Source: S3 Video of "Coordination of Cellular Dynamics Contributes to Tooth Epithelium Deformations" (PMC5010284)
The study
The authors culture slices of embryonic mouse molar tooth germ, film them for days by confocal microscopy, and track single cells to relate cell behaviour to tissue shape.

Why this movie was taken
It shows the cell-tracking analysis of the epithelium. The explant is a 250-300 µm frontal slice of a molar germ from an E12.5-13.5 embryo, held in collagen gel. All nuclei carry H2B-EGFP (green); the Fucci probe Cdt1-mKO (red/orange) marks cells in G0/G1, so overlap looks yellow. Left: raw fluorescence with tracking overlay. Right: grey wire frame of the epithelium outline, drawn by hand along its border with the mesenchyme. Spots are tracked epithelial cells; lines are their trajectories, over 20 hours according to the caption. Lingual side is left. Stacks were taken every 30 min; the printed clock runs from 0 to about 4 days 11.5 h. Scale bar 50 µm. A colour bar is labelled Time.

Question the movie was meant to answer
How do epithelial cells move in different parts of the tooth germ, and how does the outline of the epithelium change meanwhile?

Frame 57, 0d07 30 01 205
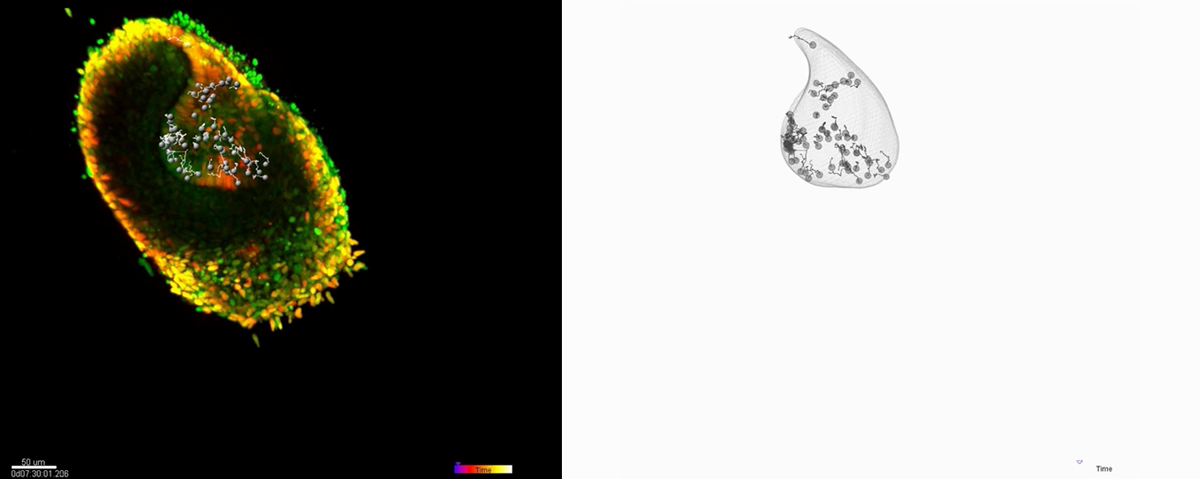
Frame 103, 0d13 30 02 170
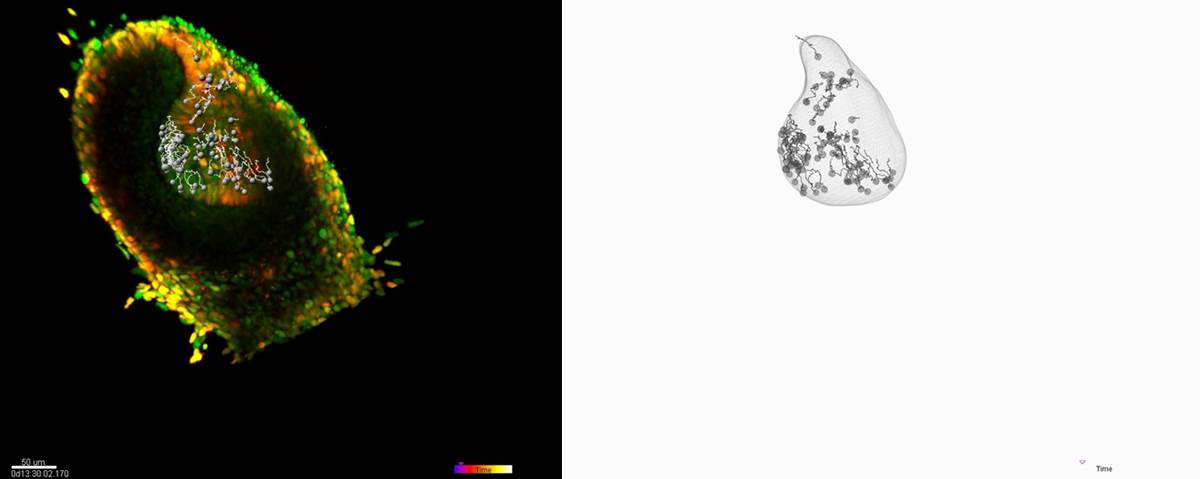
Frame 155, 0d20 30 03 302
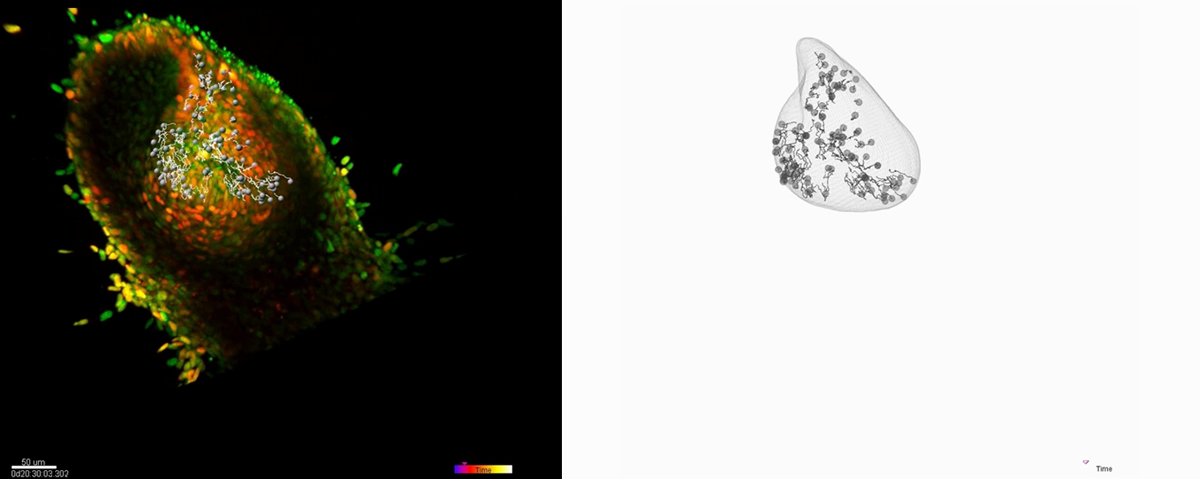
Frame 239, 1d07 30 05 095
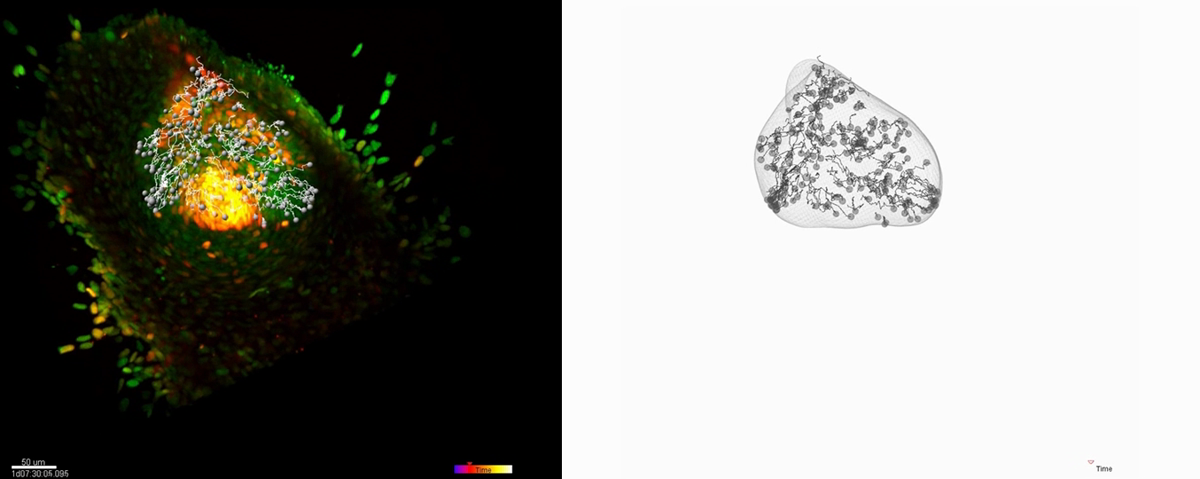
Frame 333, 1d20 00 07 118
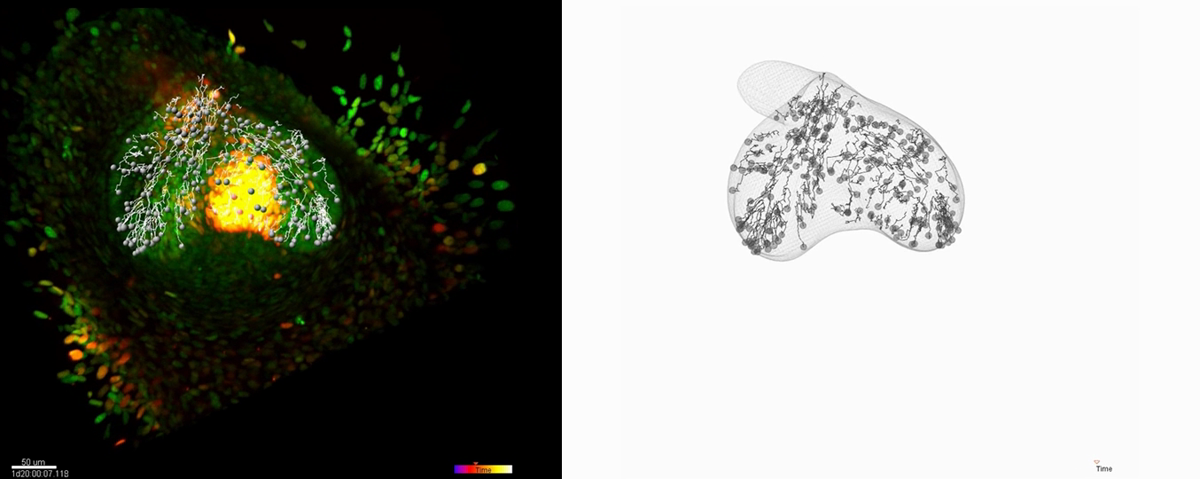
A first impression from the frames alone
Epithelium and adjacent mesenchyme enter a shared G0/G1 phase just before the knot compacts, then separate in fate. Seen: from about 16 h Cdt1-mKO rises in the bud interior, along most of its base and in a mesenchymal crescent parallel to the border. By about 31 h the crescent has thinned and the buccal base has lost signal, while the lingual-middle base is intensely positive. Inference: a broad reversible pause may come first, with knot identity stabilising only part of it. A signal spreading across the border fits the crescent hugging the base; recovery from slicing, or a change in imaged depth, are alternatives.

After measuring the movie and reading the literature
Mesenchyme under tooth bud briefly turns G0/G1
In one cultured tooth slice, nearly all visible mesenchymal nuclei just under the bud (24 of 25) carry the G0/G1 marker at 20 hours, against 0 of 16 at 6 hours and 3 of 34 at 34.5 hours; the authors already report this as a brief growth arrest.

The first reader saw something real, in one explant. In this movie, and more clearly in S2, which shows the same explant without tracks, orange G0/G1 nuclei appear in the mesenchyme under the bud base from about 14-16 h, form a crescent along the border, and are mostly gone by 31 h.

I traced the base and counted. Within 3-30 µm below it, 0 of 16 nuclei are red at 6 h, 24 of 25 at 20 h, 20 of 26 at 26 h and 3 of 34 at 34.5 h. At 30-60 µm the peak is lower, 13 of 19 at 24 h. Mean signal reaches half its rise at 16.5, 17.0, 18.5 and 20.0 h in successive shells, and does not rise at 60-80 µm; the order survives shifting the trace. The green channel rises 2.6-fold at most, and hardly at all after a plausible leak correction, while red rises 13-fold, so depth or gain is not the main cause. In the epithelium, both the outer buccal and the outer lingual base lose the signal, while the lingual-middle base saturates and becomes the knot. This corrects the first reader, who noted loss on the buccal side only. Nor is the start shared: the bud core and part of the base were already red at 6 h.

The interpretation is only partly supported. No mesenchymal cell was followed, so re-entry into the cycle is inferred, and the probe cannot separate arrest from long G1. A signal crossing the border is untested. In vivo evidence is mixed: the authors' E13.5 section in S1 Fig has many red nuclei, mixed with green, beneath the bud, but the E13.5 section in S7 Fig has a small knot and no clear crescent, and one E14.5 section in Fig 4A has red nuclei beneath the knot at a stage when they should be gone. Culture may therefore create or exaggerate the near-uniform crescent.

The deciding point is the paper. Its Results state that at 15-25 h 'growth arrest was briefly observed in the mesenchyme located at the opposite side of the invaginated epithelium', and Fig 1E draws the crescent. S3 and S4 Figs start at 25 h and map epithelium only. What I did not find there is the counting, the outward order and the passing epithelial signal. No independent movie tests these. Cell-cycle exit is known in the forming knot and beside hair placodes. Low score: real, but already in the source.

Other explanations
(1) Recovery from slicing or culture that synchronises or exaggerates a normal G1 population: about 35%. For: one explant, one start time; the S7 E13.5 section lacks a crescent; the near-uniform 24/25 is unlike the mixed S1 section. Against: no rise at 60-80 µm; the authors' cut-surface effect is excess division with little red. Not excluded.
(2) Changing depth, focus or brightness as the main cause: about 5%. Against: green rises 2.6-fold at most while red rises 13-fold, detected nuclei per shell stay about 20-25 during the rise, and the far shell does not rise. A minor contribution is possible.
(3) Movement of red cells into the measured zone: a likely contributor in the epithelial quarters as the bud widens and the knot shifts buccally (about 10% as the main cause there). In mesenchyme 0/16 to 24/25 with similar totals argues against it, but cells were not tracked.
(4) Reporter effect: mKO depends on expression as well as phase, and the Fucci-G1 insertion lies near a Shh enhancer, with effects in homozygotes but not heterozygotes. Under 5%; zygosity was not found in the text read.

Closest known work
Nearest: PMC5010284 (source, opened) reports and draws the same brief mesenchymal arrest at 15-25 h. Left as new: only the counts, the outward order and the passing signal in the outer epithelial base, in one explant.
PMC8126415 (opened at keyword passages): Fucci molars; G1/G0 cells of the presumptive primary knot emerge at the bud tip at E13.0 and condense by E13.5. Same epithelial event; the passages read describe no mesenchymal transient.
PMC6107334 (opened at keyword passages): Fucci and EdU show dermal condensate cells progressively leaving the cycle beside the hair placode. Same kind; differs in organ and in not reversing over the stages scored.
PMC6761786 (opened at keyword passages): bud-to-cap bending proceeds without proliferation; the passages read do not report the crescent.
PMC13488407 (opened at keyword passages): Fucci-G1 insertion near a Shh enhancer; a reporter caveat.
PMC4947177 (search abstract only, not opened): the knot maintains mesenchymal condensation in the incisor.

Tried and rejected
Depth or gain as the main cause (green 2.6-fold at most against red 13-fold); my earlier flat-green result holds only for a leak share near 0.3, so it is now given as a range. A whole-explant rise (60-80 µm shell flat or falling). Dependence on trace placement (order survives 6 px shifts). Using S1 as a second explant or earlier time point (its live part starts at cap stage). Fixed-strip profile in the main movie for timing: tissue moves through it. Using the E13.5 sections as clean in vivo proof: S1 Fig agrees in part, S7 Fig does not.

